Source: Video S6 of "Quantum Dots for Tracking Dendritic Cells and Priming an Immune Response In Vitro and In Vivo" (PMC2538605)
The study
The authors feed fluorescent quantum dots to mouse dendritic cells, film the uptake and the vesicles holding the dots, and test quantum dots as a label in lymph nodes and as a carrier for antigen.

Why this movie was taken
It is one of three movies testing drugs that act on the cytoskeleton (cytochalasin D, nocodazole, calyculin A). Dendritic cells cultured from mouse bone marrow took up quantum dots for 30 min at 37 °C and were then treated with 1 µM nocodazole, which disrupts microtubules, during live two-photon imaging. Red is quantum-dot fluorescence, marking vesicles that contain the dots; nothing else is labelled. Single panel. The printed clock runs from 00:00 to 06:46, apparently min:s, over 181 frames (about 2.3 s apart if evenly spaced). The moment of drug addition relative to the clock is not stated. No scale bar is visible in the frames supplied; vesicle imaging was done at 12 pixels/µm, but the movie may have been rescaled.

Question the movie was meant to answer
How, if at all, does nocodazole affect the motion of quantum-dot-containing vesicles inside dendritic cells?

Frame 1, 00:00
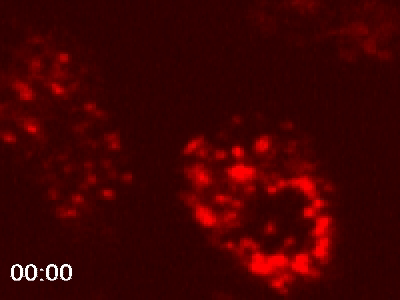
These dendritic cells have swallowed quantum dots and hold them in membrane-bound vesicles, probably endosomes and macropinosomes at mixed stages of maturation after the 30 min of uptake. Dendritic cells sample their surroundings this way, and the sorting and fusion of such vesicles decide which antigen is degraded and presented. In many cell types, endosomes ride microtubules: dynein hauls them toward the centrosome near the nucleus, kinesins carry them outward, and actin drives shorter movements near the cortex. Nocodazole binds tubulin and causes dynamic microtubules to depolymerise, so the experiment asks whether these vesicles depend on those tracks.

The brightest cell is heavily loaded, its vesicles crowding around a large, nearly dot-free region that is probably the nucleus, with others spread through the cytoplasm on the opposite side. The largest bright patches may be fused compartments or clusters too close to resolve. Its neighbour holds smaller, dimmer, scattered vesicles, from lower uptake or a different optical slice; a third cell is only a diffuse haze, probably out of focus.

One frame cannot reveal motion, and since the time of drug addition is unknown, this arrangement cannot be assumed to be an untreated baseline. Microtubules themselves are unlabelled, so their state must be inferred from vesicle behaviour.

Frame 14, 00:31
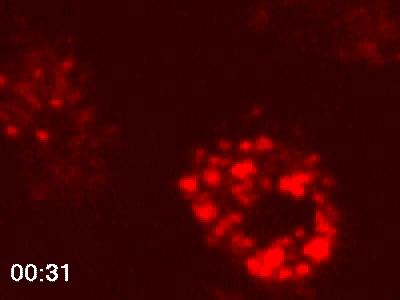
The vesicles are being rearranged within seconds, so transport is active in this cell; nothing in these frames yet marks the drug's addition. In the heavily loaded cell, the string of vesicles along one side of the presumed nucleus draws together into a compact cluster over about 25 s, while a vesicle at the cell's edge slides along the margin and a large one nearby barely shifts. These differing paths mean the cell is not simply drifting as a whole. Motors on microtubules could gather vesicles this way, but so could actomyosin flow or a change in cell shape, and the cell outline does become somewhat rounder. Clustering need not mean fusion, since vesicles closer than the resolution limit look merged.

The small spots over the dot-free region come and go, probably vesicles passing above or below the nucleus. The neighbour's vesicles fade, mostly at one end, while the loaded cell stays bright, so that end has probably left the optical slice rather than lost its dots.

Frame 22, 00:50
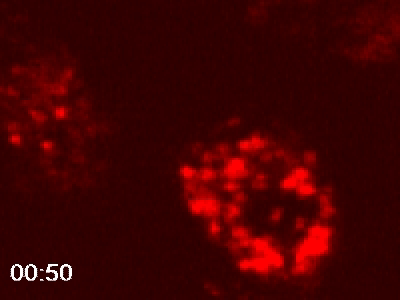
Vesicles in the loaded cell still change partners within seconds, though some hardly travel. Those along one flank of the presumed nucleus gather into a single elongated cluster, leaving a gap beside the neighbouring cluster. A small vesicle from the margin appears to move inward and join another group. On the opposite margin, vesicles spread out and regroup, while a large one nearby stays almost in place. Such uneven motion suggests local forces, probably microtubule motors or actomyosin, with some contribution from vesicles changing depth.

A faint vesicle outside the main mass slides along the cell's edge for about 10 s, then slows, perhaps in a thin protrusion. Another appears over the dot-free region and stays put for over 10 s, so not every spot there is merely passing.

In the neighbour, three bright vesicles shift together with their spacing kept, which points to movement of the whole cell rather than vesicle transport.

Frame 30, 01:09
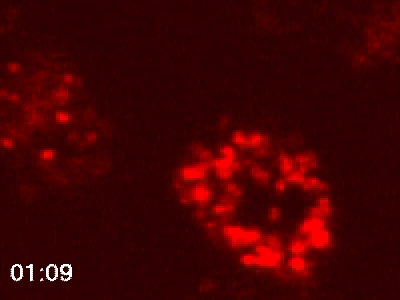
The vesicles keep regrouping without any obvious net flow toward or away from the presumed nucleus, so transport proceeds in local, uneven steps. In the loaded cell, the elongated cluster formed earlier along one flank separates again, with a vesicle group splitting from its end, and a compact cluster farther along the nuclear edge loosens into smaller spots. This favours crowding or tethering over complete fusion, though fission or depth changes could contribute. On the opposite flank, vesicles first line up beside the nucleus, then bunch together by 01:07. Microtubule motors or actomyosin could do this. Without a known time of drug addition, the motion cannot be used to judge dependence on microtubules.

One spot over the dot-free region hardly moves throughout, perhaps held in a nuclear fold or against the nuclear surface.

In the neighbour, the three bright vesicles now move apart, so whole-cell movement alone no longer explains them; cell deformation or separate transport must contribute.

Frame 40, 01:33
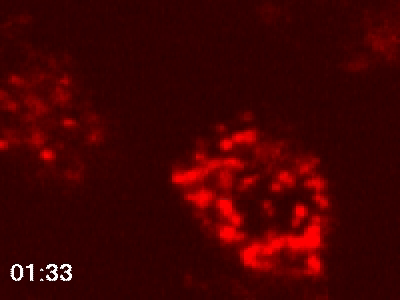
The vesicles in the loaded cell keep rearranging at their usual pace, and by 01:33 this ordinary traffic has produced some striking alignments. Early on, one perinuclear cluster breaks into smaller vesicles, while a vesicle on the opposite nuclear flank stays nearly in place from 01:14 to 01:29. Over about the last 10 s, vesicles on that flank form a chain, others form a streak reaching a more pointed cell edge, and two separate clusters join into a band. The pattern changes no more between 01:29 and 01:33 than in other steps of this length, so a sudden contraction need not be invoked.

Motors on microtubules could align vesicles like this, and local actomyosin tension could help to draw out the pointed edge. The signal hardly changes in total and the neighbour's brightest vesicle barely moves, so a jump in focus or field is unlikely. Alignment alone still does not show intact tracks.

The spot over the dot-free region persists with only small shifts, supporting the idea that it is confined there.

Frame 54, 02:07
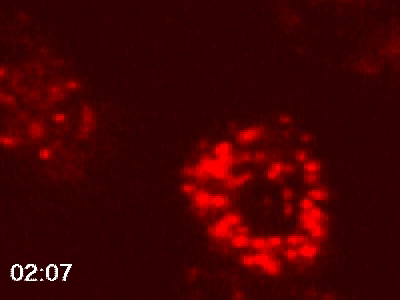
The loaded cell is rounding up, and its vesicles now form a ring around a larger, clearer dot-free region. The pointed edge draws in, and the streak that reached it collapses by 02:07 into a compact cluster nearer the nucleus; the opposite corner also becomes blunter. Actomyosin contractility or an ordinary change of cell shape probably does this, though a shift in depth could look similar; nothing in the frames marks the drug's addition, so it cannot be put down to nocodazole.

Vesicles still move within the ring. The band formed by 01:33 breaks up, lines up again along the nuclear edge around 01:55, then separates into distinct spots, so that joining was not stable fusion. A vesicle near the nuclear rim appears to merge into the marginal cluster between 01:46 and 01:55.

The persistent spot over the dot-free region fades almost in place, more consistent with leaving the optical slice than with sideways transport. The neighbour's brightest vesicle shifts only slightly, so mobility remains uneven.

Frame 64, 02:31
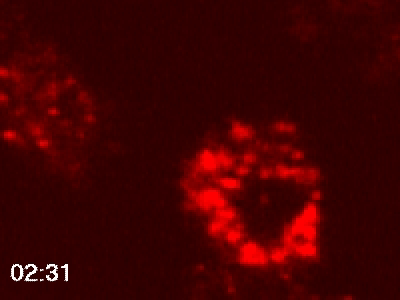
The vesicles in the loaded cell now shift mainly as neighbouring groups, which suggests that the cytoplasm around them is deforming more than that single vesicles are travelling far. On one flank and at the adjoining end, they pack into a wedge and the dot-free region narrows from round to nearly triangular. This starts by about 02:19 and is strongest by 02:31. The nucleus may be indented or merely seen at another depth. The cell margin there flattens into a corner, although the cell as a whole is no more elongated than at 02:07.

A bright group on the nuclear edge barely moves from 02:12 to 02:26, then a row of vesicles appears there by 02:31. Actomyosin tension probably drives the collective change, although microtubules could align the row.

The faint spot over the dot-free region is still detectable, so it had dimmed rather than left. The neighbour's bright vesicles shift modestly in the same direction, consistent with whole-cell movement.

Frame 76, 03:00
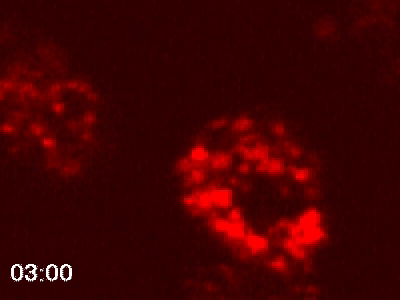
The squeeze on the dot-free region largely relaxes, so the triangular shape was transient and argues against a lasting nuclear indentation. The region is rounder by 02:36, while the packed wedge loosens, leaves a separate vesicle at the corner, then regroups into a compact cluster by 03:00.

Vesicles still travel short distances: one at the nuclear edge joins the adjoining flank cluster within 5 s. That cluster then gradually draws into a band pointing from nucleus to margin, while a large peripheral group next to it thins to one bright spot with scattered companions. The row seen at 02:31 breaks up by 02:36, and a looser arch forms nearby by 02:55 before fragmenting, so alignment is brief. Actomyosin-driven deformation plus short motor-driven steps could explain this; depth changes may contribute, and no drug effect can be isolated.

A second faint spot appears over the dot-free region by 02:51; at 03:00 the original position is empty, so the long-confined vesicle has probably moved or left the slice. The neighbour's bright vesicles shift only slightly.

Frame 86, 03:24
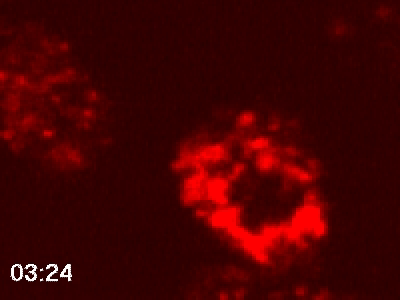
For about 20 s the loaded cell's vesicles make only short local moves, the calmest spell so far; the larger change comes between 03:20 and 03:24, and much of it is probably a shift in optical depth. In that step the separate clusters beside the nucleus become a continuous band, while the neighbour shows a different vesicle pattern, spots sharpen in cells at the edges of the field, and the loaded cell and its neighbour both brighten by 15 to 20%. Separate cells are unlikely to reorganise and gain signal together, so the sudden band is weak evidence for contraction or fusion.

The slower changes are more trustworthy. From 03:05 to 03:20 small vesicles edge along the nucleus from the thinned peripheral cluster, partly closing the gap to the opposite flank, while a bright marginal vesicle on the far side gives way to a looser group by 03:12. Microtubule motors or actin could drive such steps. A faint spot over the dot-free region stays put from 03:08 to 03:20, so confinement and local movement coexist, with no general arrest.

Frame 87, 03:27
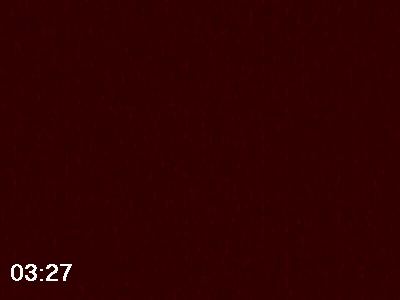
The cells themselves tell us nothing in this frame: quantum-dot signal vanishes from every cell at once, within about 3 s, leaving only background. No cellular process is likely to do this. Quantum dots resist bleaching, and exocytosis, quenching or nocodazole acting on microtubules would not empty separate, unevenly loaded cells together. Excitation or detection was probably interrupted, or the focal plane moved well away from the cells.

One plausible reason is that the experimenter paused here to add nocodazole, perhaps closing a shutter against room light; the apparent depth shift just before, at 03:24, would fit handling of the dish. That is a guess, since the frames do not mark the addition, and a simple refocus would look the same.

If it is right, the motion so far is the untreated baseline. The useful test is whether vesicles, once visible again, still regroup as they did before.

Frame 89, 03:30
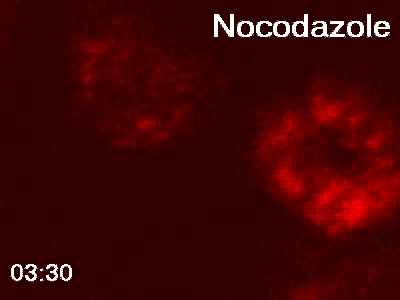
The vesicles come back into view still loaded with quantum dots, so the cells did not empty during the dark gap, and the interruption came from the imaging. The word "Nocodazole" now appears, which strongly suggests that the drug was added around this break. The motion before 03:27 is therefore probably the untreated baseline. The loaded cell and its neighbour both lie about half a cell width from where they were at 03:24, displaced together, so the dish or field was moved during the pause, as handling for drug addition would do.

In the heavily loaded cell, vesicles still ring an irregular dot-free region, probably the nucleus, with the densest cluster at one end. The neighbour keeps one bright vesicle among dimmer ones. No gross dispersal or collapse of the vesicle population is evident, but a single frame cannot show whether transport has slowed, and the cells are out of focus.

The time of exposure is also uncertain, because the clock may not count the whole pause. In other cells, dynamic microtubules usually take minutes to depolymerise, while stabilised ones last longer. The coming frames should be compared with the baseline regrouping.

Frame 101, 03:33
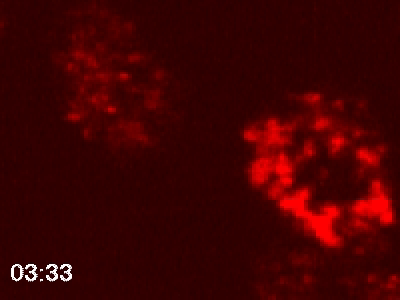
The loaded cell still keeps its vesicles in a ring of clusters around the dot-free region, so the start of nocodazole exposure has not visibly scattered them. Most of the change since 03:30 is probably refocusing after the break rather than transport: vesicles sharpen in all three cells within 3 s, and the two larger cells also shift sideways. The merged-looking masses at 03:30 were partly blur, so that frame is a poor starting point for judging the drug.

In the sharper slice, the loaded cell's vesicles form a nearly continuous chain along one flank, a dense cluster at the adjoining corner, and separate vesicles on the opposite side. The neighbour holds many small, scattered vesicles, so its sparse appearance earlier partly reflected depth.

In other cells, microtubule loss scatters perinuclear endosomes and lysosomes over minutes, so an intact ring now does not rule out an effect. This frame makes the better reference; whether the vesicles still regroup remains to be seen.

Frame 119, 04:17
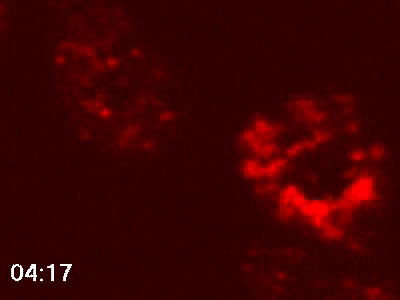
Vesicles in the loaded cell regroup about as fast as before for the first 15 to 20 s of this interval, then slow down, the first sign of an effect after the probable nocodazole addition. A brief loss of focus dims all cells by about half at 03:38, but the loaded cell returns by 03:40 in nearly the same slice. By then the flank chain has broken into separate groups. From 03:55 to 04:09, a pair of vesicles on that flank and the large clusters beside the nucleus largely keep their places. By 04:17 the pair draws into a band, two separate vesicles at the nuclear edge give way to a thin row, and the clusters at the near end become bridged.

The opposite flank's cluster shifts gradually inward with the cell margin, which suggests actomyosin or shape change rather than independent transport.

In the neighbour, one bright vesicle barely moves, while another creeps to the margin by about 04:02 and then stays.

From about 03:55 the loaded cell's vesicle pattern changes less over 10 s than in almost all of the baseline, roughly matching its calmest spell, from 03:05 to 03:20, but lasting longer. Shortening of dynamic microtubules is a likely cause. The continued regrouping rules out arrest, and the new row could reflect surviving tracks or the nuclear surface.

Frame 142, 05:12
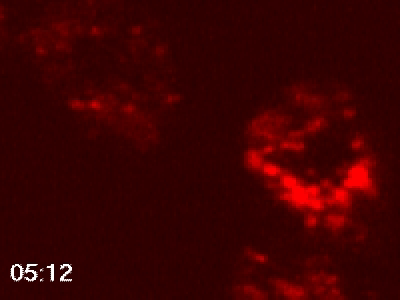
Vesicles in the loaded cell now largely keep their neighbours, the clearest sign so far that nocodazole is slowing their transport. Between 04:17 and 04:36 the flank clusters close their gap and form a chain along the presumed nucleus. From then to 05:12 the same chain and large corner cluster remain recognisable, whereas baseline clusters often split or regrouped within 5 to 20 s. A faint spot over the dot-free region also stays nearly in place from 04:26.

What remains is mostly slow, collective movement: the chain and the vesicles outside it edge inward together, probably as actomyosin reshapes the cell. Small local moves persist, such as the separation of two spots below the chain by 05:03. This would fit the loss of microtubule tracks, with vesicles crowded or tethered but not scattered.

The neighbour's vesicles drift slowly and its centre clears, while more vesicles appear in the cell below, so cell movement or a focal drift contributes. Calm baseline spells lasted only about 15 to 20 s, so this longer one strengthens, but does not prove, a drug effect.

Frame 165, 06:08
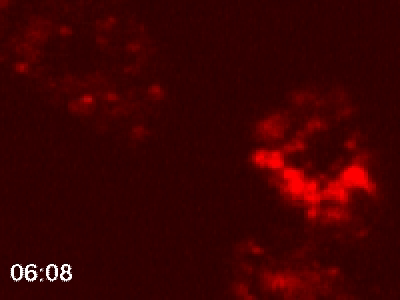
Nocodazole's probable effect is now clearer: vesicle transport in the loaded cell has nearly stopped. The chain along the presumed nucleus, the corner cluster and the two spots outside the chain stay recognisable from 05:12 to 06:08. With the earlier calm stretch, this arrangement has lasted about 90 s, whereas baseline groups often changed within 5 to 20 s. The slowing has also levelled off, with the pattern changing at the same low rate throughout this interval.

The remaining movement is slow and shared. The outer vesicles edge inward, and between 05:58 and 06:08 the chain's far end bunches into a compact group. Actomyosin tension or cell deformation probably does this, as motors without tracks should carry vesicles little.

The neighbour's vesicles shift away from the loaded cell and turn about its centre. The loaded cell does not share this drift, so the neighbour itself is probably moving and carrying its vesicles along. Its brightest vesicles keep their order, but they could also be followed for this long before the break, so the neighbour shows no clear slowing of its own.

Lost microtubule tracks explain the loaded cell best, although phototoxicity or cooling without a vehicle control could also slow transport. No outward scattering has appeared.

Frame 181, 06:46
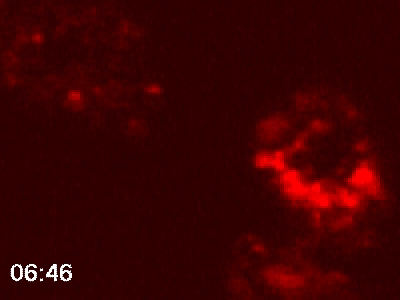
Vesicle transport in the loaded cell remains nearly stopped to the end of the movie, in keeping with loss of microtubule tracks. The chain beside the presumed nucleus and the corner cluster are still recognisable, so this arrangement has lasted about 130 s since 04:36, far longer than the calm spells before the break.

The residual change is slow. The chain's lower end and the corner cluster spread slightly apart, the group between them separates from the corner by 06:46, and the dot-free region widens a little. The outer vesicles grow fainter, and the corner cluster eases back outward with the margin beside it, so the earlier inward drift reverses. Gentle actomyosin-driven deformation, with some change in depth, probably explains this.

The neighbour's vesicles keep sliding away from the loaded cell, fastest on its far side, so the cell is probably turning or deforming as it moves. Cell movement therefore continues while the loaded cell's vesicle transport falters, which argues against a general shutdown, though phototoxicity cannot be excluded without a vehicle control.

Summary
Dendritic cells store swallowed quantum dots in vesicles, probably endosomes and macropinosomes. Motors on microtubules usually carry such vesicles, while actomyosin reshapes the cytoplasm around them. From 00:00 to 03:24, probably before the drug, vesicles in the heavily loaded cell ringed a dot-free region, probably the nucleus. They split, lined up and regrouped, often within 5 to 20 s, with no clear net flow inward or outward. The pace stayed steady for over 3 min, with no sign of gradual decline.

All signal vanished at 03:27 and returned at 03:30 with the word "Nocodazole" and the field displaced, so the drug was probably added at this break. Regrouping was as fast as before until about 03:50, then slowed over roughly a minute. A chain beside the nucleus and a corner cluster stayed recognisable from about 04:36 to 06:46, changing mainly by slow, shared drift. Vesicle transport thus declined in the loaded cell while its neighbour kept shifting or turning.

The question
The movie answers partly: in the loaded cell, nocodazole probably slows vesicle motion strongly, leaving slow collective movement. After 10 s, the similarity of the vesicle pattern to itself (1 means identical) is about 0.6 throughout the baseline and never above about 0.72, rises to about 0.75 by 04:00, and holds near 0.9 from 05:05. This gradual onset fits microtubule loss, which takes a few minutes in other cells (PMC4061085), although the true exposure time is unknown because the clock may omit a pause.

The answer rests mainly on one cell, without labelled microtubules or a vehicle control. The dimmer neighbour shows no comparable slowing, perhaps partly because it moves, turns and changes depth. Vesicles in the companion cytochalasin D and calyculin A movies do not slow after their drug labels appear, so handling and imaging alone are unlikely causes. Cooling is a real alternative: in the companion temperature movie, vesicles slow at 27 and 23 °C and recover at 37 °C, and no temperature is shown here.

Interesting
1. The vesicles did not scatter outward as transport slowed; the ring persisted at 06:46. Crowding, actin or tethering may hold them, or exposure was too short. I am moderately sure of the persistence, not its cause. Longer three-dimensional imaging with labelled tubulin, then added actin inhibitor, would test this.

2. Clusters joined and separated before the drug, as with the band of 01:33 that broke up by 02:07. Reversible crowding or tethering is likelier than complete fusion, but depth changes make this moderate confidence. Loading vesicles with two dot colours in sequence and testing for lasting content mixing would distinguish them.

3. The two cells may respond differently. The neighbour drifted and turned late in the movie while its vesicles showed no clear slowing. Cells can keep moving without microtubules: T cells in nocodazole keep their migration speed, with raised RhoA activity (PMC2808253), so actomyosin may drive this movement. I am fairly sure of the movement but unsure of its cause; focal drift may add to it. Tracking vesicles in many cells, with membrane labelling and ROCK or myosin inhibition beside vehicle controls, would test both points.

